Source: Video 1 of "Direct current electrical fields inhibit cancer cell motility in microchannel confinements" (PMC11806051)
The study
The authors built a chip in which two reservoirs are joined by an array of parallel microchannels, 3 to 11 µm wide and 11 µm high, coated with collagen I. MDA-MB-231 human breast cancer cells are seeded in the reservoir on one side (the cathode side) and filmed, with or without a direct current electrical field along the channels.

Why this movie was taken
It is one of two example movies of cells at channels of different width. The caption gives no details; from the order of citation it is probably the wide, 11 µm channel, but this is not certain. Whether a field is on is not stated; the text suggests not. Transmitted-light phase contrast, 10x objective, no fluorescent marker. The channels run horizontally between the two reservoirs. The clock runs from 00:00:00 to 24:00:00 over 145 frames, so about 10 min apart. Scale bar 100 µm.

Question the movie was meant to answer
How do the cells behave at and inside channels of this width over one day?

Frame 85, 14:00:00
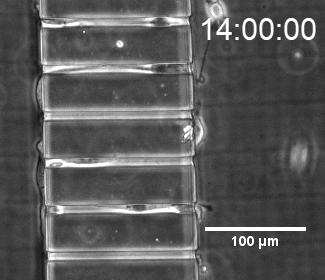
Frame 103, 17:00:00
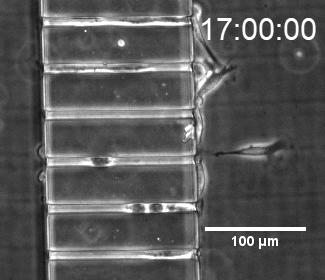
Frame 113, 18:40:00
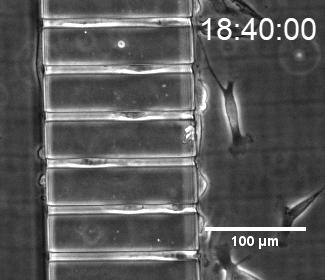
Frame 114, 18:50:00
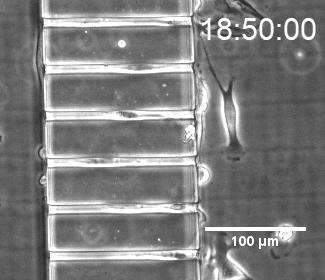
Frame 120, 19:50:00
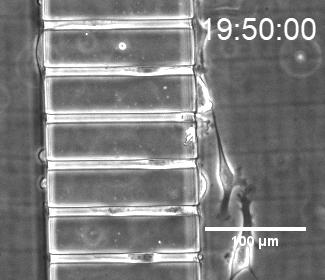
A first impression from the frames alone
One compact body becomes two separating bodies inside the channel: probable division along the channel axis after a long stall. Seen: a cell holds position as a compact, width-filling body from about 14:30, lengthens by 16:30, and is two adjoining bodies by 17:00. These move apart and elongate by 18:40, and are nearly 60 µm apart by 19:50. Known: mitotic cells try to round up, and confinement that blocks rounding can delay or disturb mitosis. Inference: some stalled cells are dividing rather than failing to migrate, so a speed or crossing count that ignores mitosis would be biased. The compact phase of about 2.5 h would be long if all of it were mitosis. A third dark body beside the pair at 17:00 and the unequal look of the bodies at 17:40 leave close packing or an irregular division open.

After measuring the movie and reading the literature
A cancer cell divides lengthwise inside a channel
A breast cancer cell paused in a narrow channel pulled in its long arms, filled the channel as a short plug for about 40 minutes and split into two cells of similar length along the channel, and a second cell in another channel of the same movie did much the same.

The test that would settle this, a chromatin marker, is absent, so division is inferred from shape. Within that limit, 2 of 2 clear splits, in 6 channels of one movie, look like ordinary division along the channel axis.

Fifth channel. The left neighbour leaves at about frame 85, and one dark body is then followed until a simple fork. At 88-95 the centre is 14-15 µm long with arms reaching both ways. The arms are pulled in over 96-101 and the body becomes a 24-25 µm plug filling the channel, with dark cross-bands. At 103 it is two bodies of 11 µm, 18 µm apart. They re-spread and are about 59 µm apart by 19:50.

First channel. A plug of 19-21 µm becomes two bodies of 9 µm at frame 94. Here only the right-hand product can be followed; the left meets an incoming cell.

The main rival is two cells pressed together, which this movie also contains. Measured in the same way, that plug is 36-43 µm and parts into bodies of 19-29 µm. The event is too small to be two whole cells. Against my reading: dark area rises from 141 to 191 px as the plug forms, spread cells are too pale for the detector, and the products differ in dark area (74 and 66; 81 and 55 in the first channel), so they are alike in length only.

The first reader's two doubts weaken. The third body is a pale 5-7 µm fragment in the old arm; a transient third body also appears beside a dividing cell in the open reservoir of Video 2. The 2.5 h phase is mostly a spread cell with a compact centre. The plugs last about 40 and 50 min, against about 80 and 60 min rounded for two open-reservoir cells. No delay is seen, but two against two proves little, and an early hidden stage remains possible.

In the narrow-channel movie 0 of 4 entered channels fork; too few cells to speak about width.

The paper states twice that dividing cells were left out of tracking, so the suggested bias in speed does not apply; for crossing counts it is unclear. All five figures show no division; the supplement's pictures could not be opened. Its captions label this movie 3 µm, yet the lumen measures about 11-13 µm: they appear swapped.

HT1080 cells in 12 µm collagen-coated channels all divide this way, and MDA-MB-231 in collagen withdraw protrusions first. What is left is a further example in another cell line.

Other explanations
1. Two cells packing and parting, about 5%. For: it happens here at frames 76-80; dark area rises by about 50 px as the plug forms; a pale spread cell in the right arm could escape the detector. Against: plug 25 px against 36-43, halves 11 px against 19-29.
2. Irregular or three-way division, about 2%. For: the third body and unequal dark areas. Against: the third body is 5-7 px, pale and in the old arm; a transient third body also appears beside a dividing cell in the open reservoir of Video 2 (frames 109-110), so it is not special to the channel.
3. Mitosis prolonged by confinement, about 10% (a claim about timing, within division). The plug lasts 40-50 min; an early stage hidden in frames 88-98 cannot be excluded without chromatin.
4. Death or artefact, under 1%: both products re-spread; no repeated frames.

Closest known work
PMC4872764 (opened) is nearest: all HT1080 cells in 12 µm collagen-coated microchannels, filmed by 10x phase contrast every 7 min, divided in an elongated mode. In collagen gels MDA-MB-231 also showed elongated mitosis, the long axis predicted the division axis, over 99% of MDA-MB-231 withdrew protrusions first, and elongated mitosis was not delayed (durations reported there; H2B example in HT1080). Same: geometry, coating, axis, arm withdrawal. Left as new: only that MDA-MB-231 does this in a channel, 2 events.
PMC3382600 (opened): HeLa flattened to 3-7 µm show delayed, unequal and multi-daughter divisions. Differs: vertical confinement; here two daughters of similar length and no evident delay.
PMC7887597, PMC4696517, PMC7063569 (not opened, abstracts only): elongation in gels, rounding against pillars, rounding under stiff gel.

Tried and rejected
First crop missed the channel and the first Video 2 kymograph used wrong rows; redone in checks. A ratio-to-median detector broke bodies into pieces and was replaced by threshold lengths. Dark area as a test of equal daughters failed because touching bodies fuse. A possible third division in the fifth channel at frame 75 was not scored because of crowding. A search for the sarcoma confinement and division paper found no open copy.

